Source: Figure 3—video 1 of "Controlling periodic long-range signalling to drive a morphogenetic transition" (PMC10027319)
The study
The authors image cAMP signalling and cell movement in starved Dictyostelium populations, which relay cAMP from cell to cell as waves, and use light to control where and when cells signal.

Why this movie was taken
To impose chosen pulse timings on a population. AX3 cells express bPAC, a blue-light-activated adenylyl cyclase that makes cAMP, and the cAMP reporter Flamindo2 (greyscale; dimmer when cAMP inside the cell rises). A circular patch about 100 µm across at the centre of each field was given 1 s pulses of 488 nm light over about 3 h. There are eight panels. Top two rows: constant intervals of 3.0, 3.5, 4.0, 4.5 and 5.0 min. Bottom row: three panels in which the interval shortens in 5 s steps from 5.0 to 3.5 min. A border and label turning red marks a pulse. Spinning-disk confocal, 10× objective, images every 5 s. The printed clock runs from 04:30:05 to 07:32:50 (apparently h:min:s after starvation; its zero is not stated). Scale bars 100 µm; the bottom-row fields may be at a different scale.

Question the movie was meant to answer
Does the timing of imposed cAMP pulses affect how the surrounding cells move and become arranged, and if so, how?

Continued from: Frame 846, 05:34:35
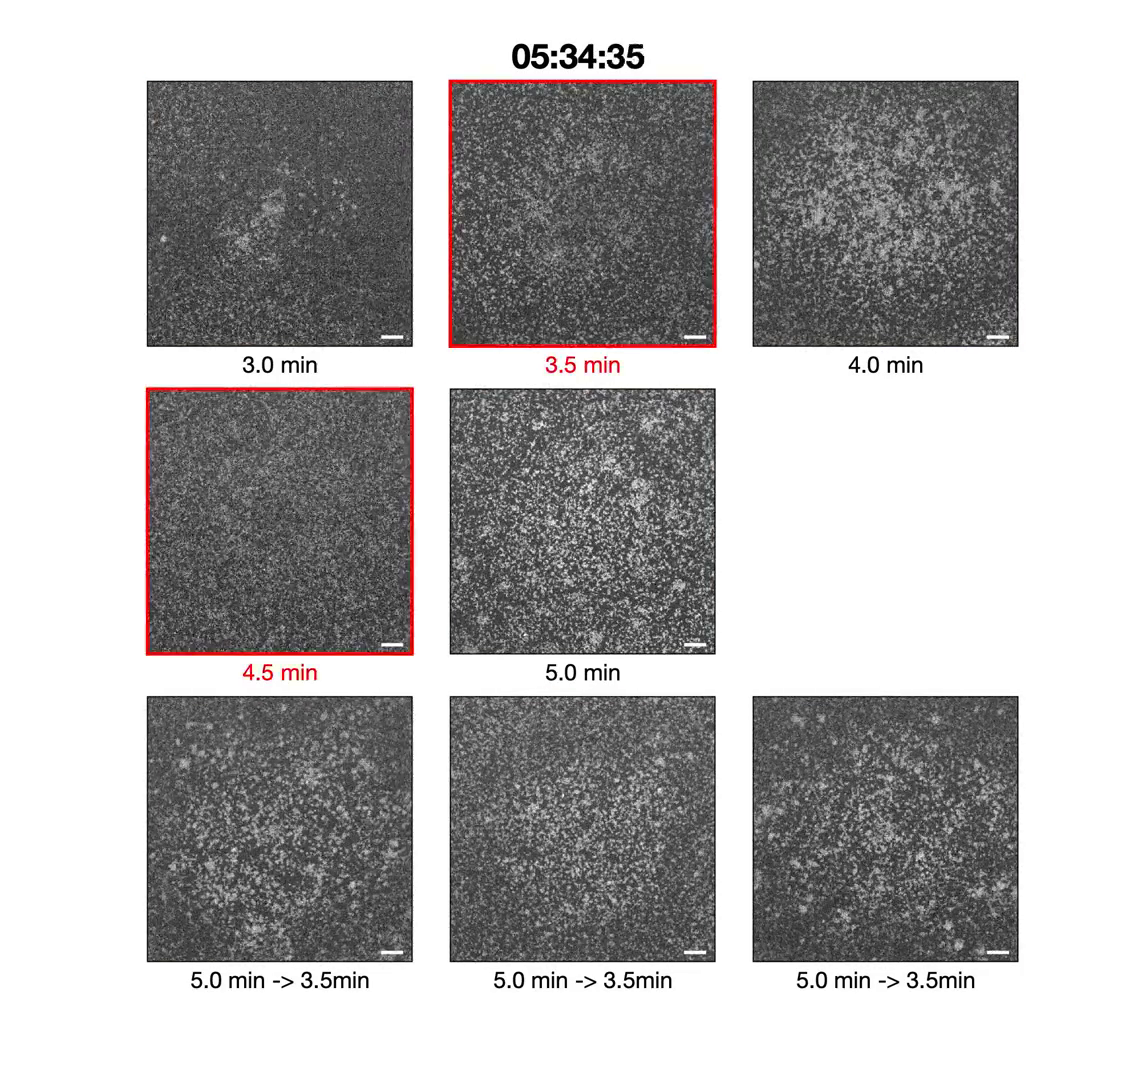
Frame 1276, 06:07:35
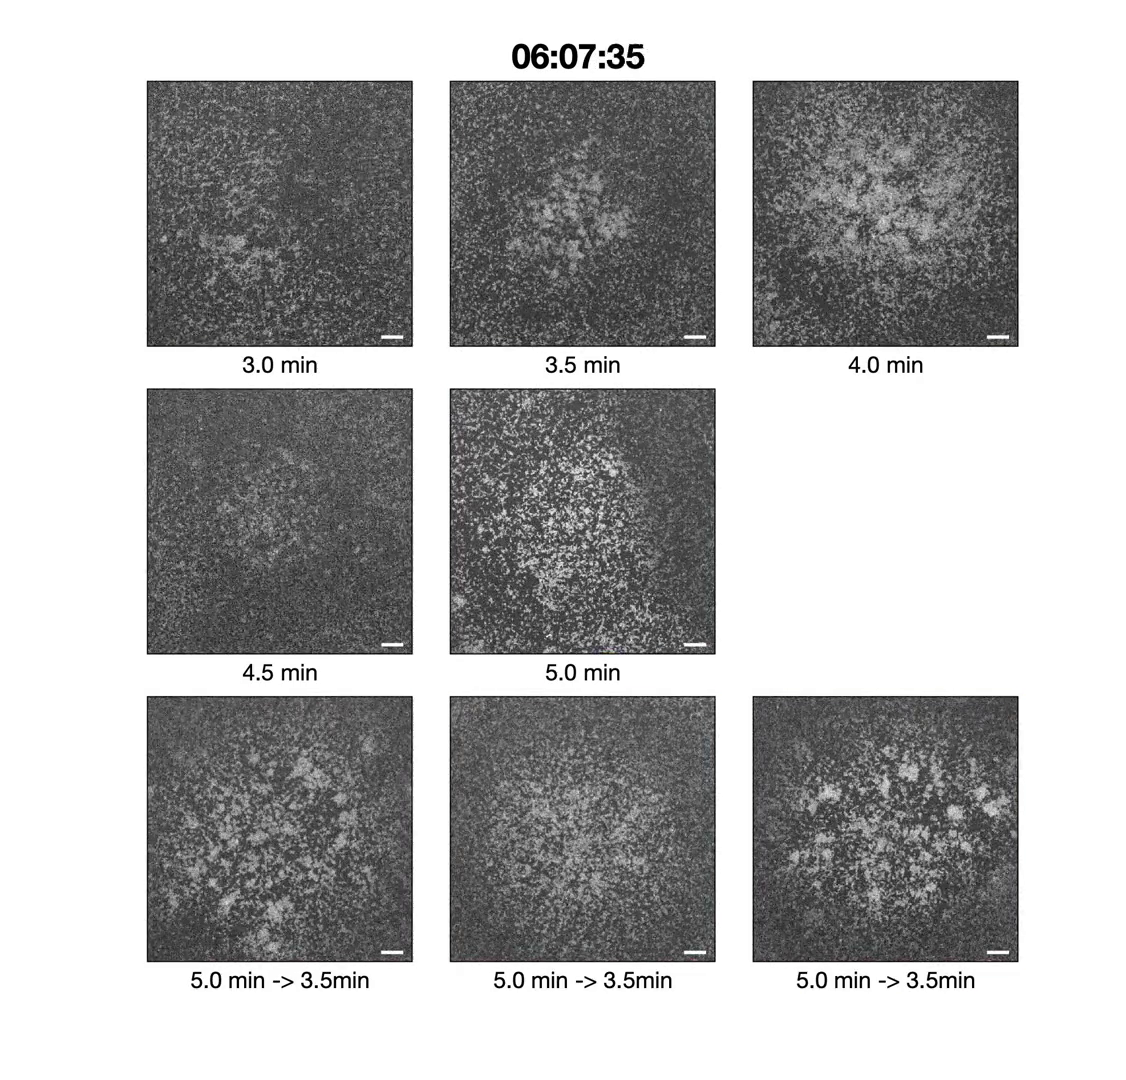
Not every population follows its light pulses now. In the 5.0 min population, since about 06:00, cAMP waves enter from one side of the field, cross the patch and reach the far side, and the next enters about 4 min later. Cells beyond the field therefore fire faster than the light, so they reach central cells first and tend to leave them responding or refractory when the pulse comes. The 3.0 min cells have also lost their patch: waves sweep diagonally from one corner every 4 to 4.5 min, and the extra pulses no longer set the rhythm. One interval is probably too slow to compete with rival centres, and the other too fast for cells to follow.

The 3.5, 4.0 and 4.5 min and shortening-interval populations still answer each pulse from the centre: cells there recover first, and the recovered disc spreads behind the wave.

Cell arrangement has diverged too. The 3.5 min cells have gathered into a tight group of clumps around the patch, and the 4.0 min cells form a broader network. The third shortening-interval population has coarser, scattered clumps, while the second remains finer, so identical timing does not give identical patterns. The 3.0 min cluster has not grown into an aggregate. No long continuous streams are clear.

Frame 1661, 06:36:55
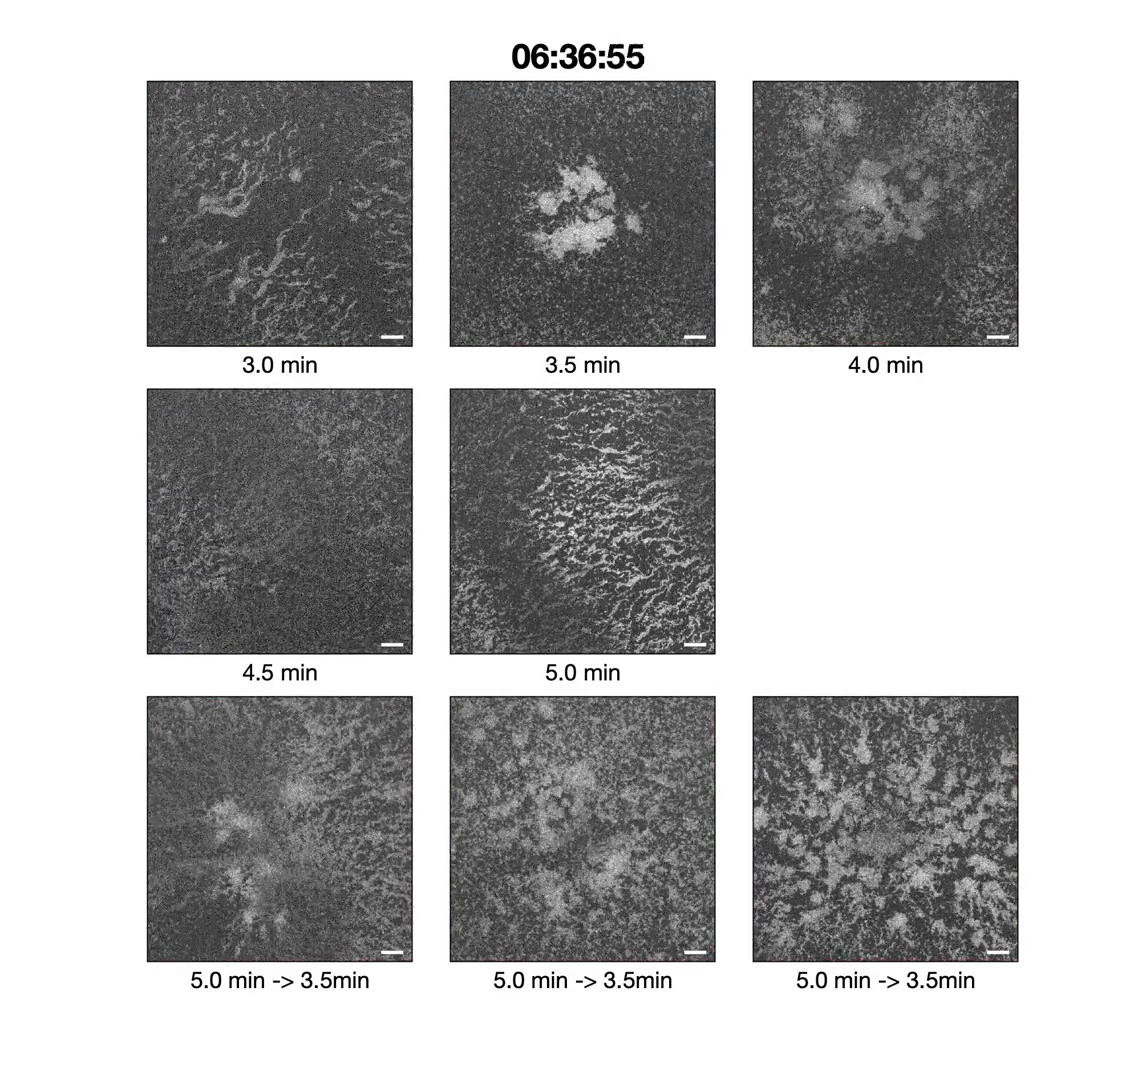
The cells now aggregate, and who controls the waves decides where they go. The 3.5 and 4.0 min cells still cycle with their pulses and have condensed into dense clumps around the patch. The 5.0 min cells form parallel files along waves crossing from outside. From about 06:20 the 4.5 min cells too are led from one side, every 4.3 min, with waves crossing the patch before its pulse. The 3.0 min cells cycle about every 4 min and form oblique streams without a central aggregate.

The shortening-interval cells briefly outrun their relay as the interval reaches 3.5 min near 06:16. Central cells keep responding, but cells about 500 µm out lag and miss roughly one pulse; in the first population the 06:26:10 response stays local for over a minute. Outer cells are probably still refractory.

In the third and then second population, near 06:30 and 06:34, the next wave crosses the field in under a minute, about twice as fast as before, and within about 2 min the cells round up into many small clumps. A near-synchronous rise by rested cells probably gives little direction, so neighbours attract each other. The first population still has branched streams converging on central clumps.

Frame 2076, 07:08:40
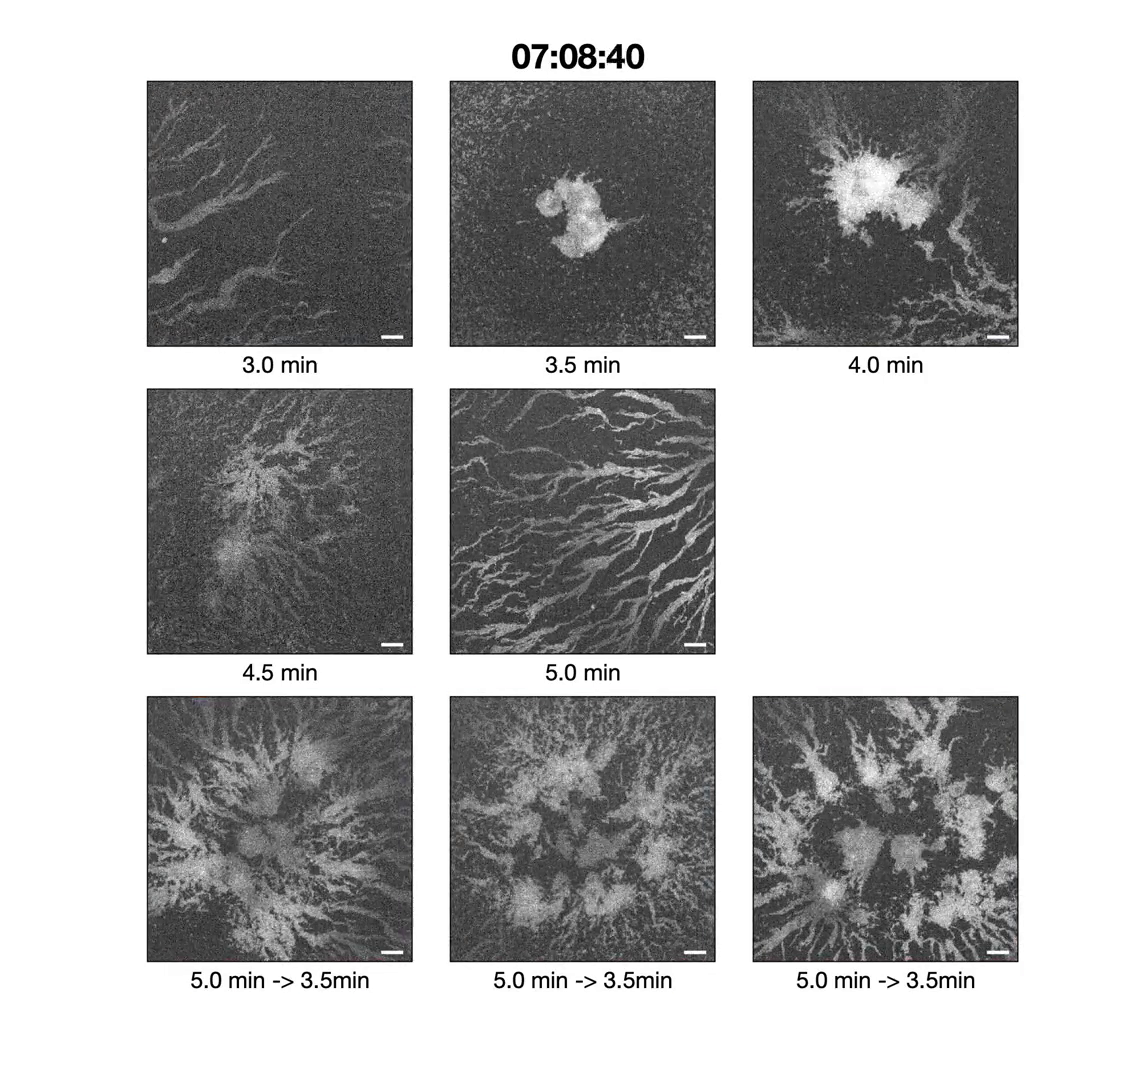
The cells have now largely committed to aggregation territories, and these differ with pulse history. The first shortening-interval population went through the change seen earlier in the others: near 06:41 a wave crossed the field in under a minute and its streams broke into many clumps within a few minutes. All three such populations have since rebuilt streams reaching nearly the whole field and pointing toward a broad group of clumps around the patch. After their 07:04:45 pulse, the first population's central cells dim in Flamindo2 and recover before outer cells, and the cycle stays at 3.5 min, so light still paces the centre. This suggests that the cells have caught up with the short interval.

The 3.5 min clumps have fused into one compact mass, probably through cell-cell adhesion, and it still dims with every pulse, but scattered cells beyond its cleared zone remain unrecruited. The 4.0 min aggregate is larger, with streams. It cycles at about 3.7 min, dims before its 07:08:05 pulse and brightens afterward, so it now probably fires on its own.

The 3.0 and 5.0 min cells stream toward centres outside their fields, leaving the patch without an aggregate. The 4.5 min cells form two off-centre foci inside the field.

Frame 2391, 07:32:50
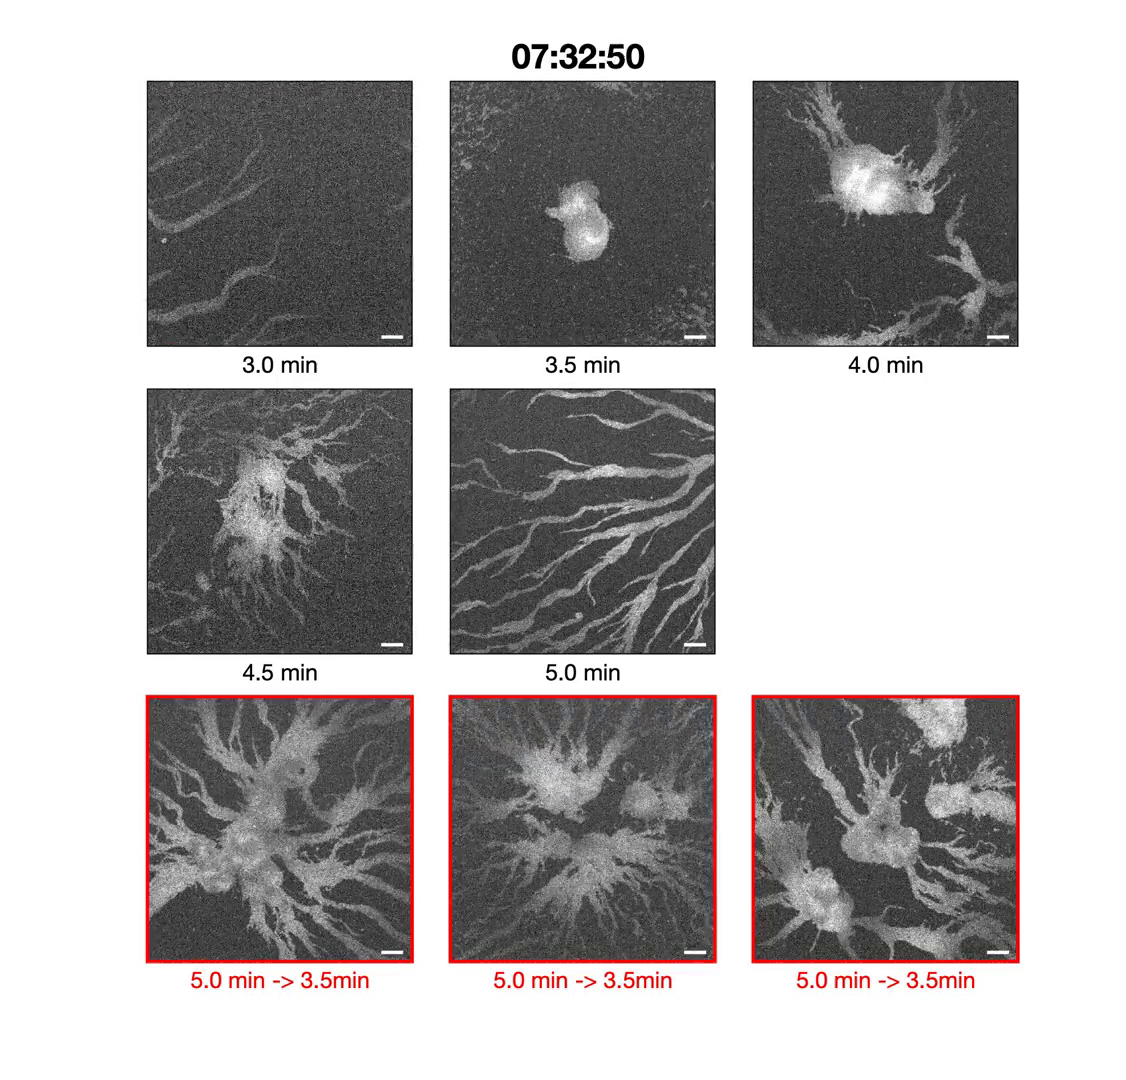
The populations are condensing cells within their territories, and the densest now make their own rotating waves. In the 4.0 min mound, curved bands of Flamindo2 dimming sweep around the mass, about every 3.2 min, faster than its light. The 3.5 min mound still darkens almost as a whole with each pulse, but between pulses curved waves turn in its lobes. Spiral waves need no pacemaker, because each front re-excites cells once they recover, so they can escape a slower clock. Other work also finds shorter cAMP periods in loose mounds, about 2.5 min against 5.6 min in early aggregation (PMC6345914).

Neighbouring files have fused into fewer, thicker streams, probably through cell-cell adhesion, which in the 3.0 and 5.0 min fields still lead out. In the first and third ramped populations, the central cells dim sharply at the 07:29:10 pulse and recover within about 2 min, following the 3.5 min mean interval. The first has joined into a branched central mass, the second keeps separate clumps and the third several mounds. The 4.5 min foci have nearly merged, and dimming starts at one and covers the mass before the 07:31:35 pulse, suggesting self-pacing.

Timing appears to affect recruitment, but single constant-interval fields and rival centres limit that conclusion.

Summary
Starved Dictyostelium cells relay cAMP: receptor cAR1 drives both movement up the gradient and more cAMP synthesis through ACA, and adaptation then makes cells briefly refractory. Light-activated bPAC enters this loop directly.

From 04:30 the scattered cells already answered light. Patch Flamindo2 dimmed within about 20 s, and faint waves spread at roughly 300 to 450 µm/min. They strengthened over the next hour, as expected if cAR1 and ACA rise with development. The 3.0 min population was the exception: its patch followed the light, but outer cells fired about every second pulse.

Cell position followed later. From about 06:00 outside waves took over the 3.0 and 5.0 min fields, and from about 06:20 waves from one side led the 4.5 min cells. The ramped populations lagged near 06:20 to 06:40, broke into clumps, then rebuilt wide streams. By 07:32 the 3.5 min cells had made a compact mound, the 4.0 and 4.5 min cells streaming aggregates, and the 3.0 and 5.0 min streams led out of their fields. Rotating waves circulated in the 3.5 and 4.0 min mounds.

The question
Partly. Timing affects who controls the waves, and the waves decide where cells go. In the study's unlit population (Figure 1—video 1), the natural interval shortens from about 7 min near 04:30 to 4.1 near 05:45, 3.5 near 06:50 and 3.1 near 07:30. A 3.0 min interval is thus too short early for neighbours to follow, and 5.0 and later 4.5 and 4.0 min become too long to stay in control. Ramping to 3.5 min roughly tracks the cells, slightly ahead of them near 06:15, and the ramped centres kept wide territories in all three fields, yet with one, several or many mounds. Against a clear answer, each constant interval has one field, starting density and rival centres differ, and no unlit field from the same experiment is shown.

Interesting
1. The 4.0 min mound escapes its light: its period falls from 4.0 to about 3.2 min as curved waves turn inside it. The 3.5 min mound has such waves too but is still darkened by each pulse. Fairly sure of the waves, less of their cause. Stop the light at different times, or pulse at several phases of the rotation.

2. Each ramped population switches from aligned cells to many small clumps within a few minutes, after outer cells miss a pulse and the next wave crosses in under a minute. Fairly sure of the sequence, as three fields agree. Longer rest may let cells fire almost together, erasing the gradient; a focus or handling disturbance is possible. Omit one pulse deliberately and track cells with a non-cAMP marker.

3. The 3.5 min waves fade about 400 µm from the patch, and that mound formed with few streams while outer cells stayed behind. Early short intervals might shorten relay range, or density may be low. Unsure, with one field. Replicate at matched density and compare constant 3.5 min with ramped and reversed ramps.

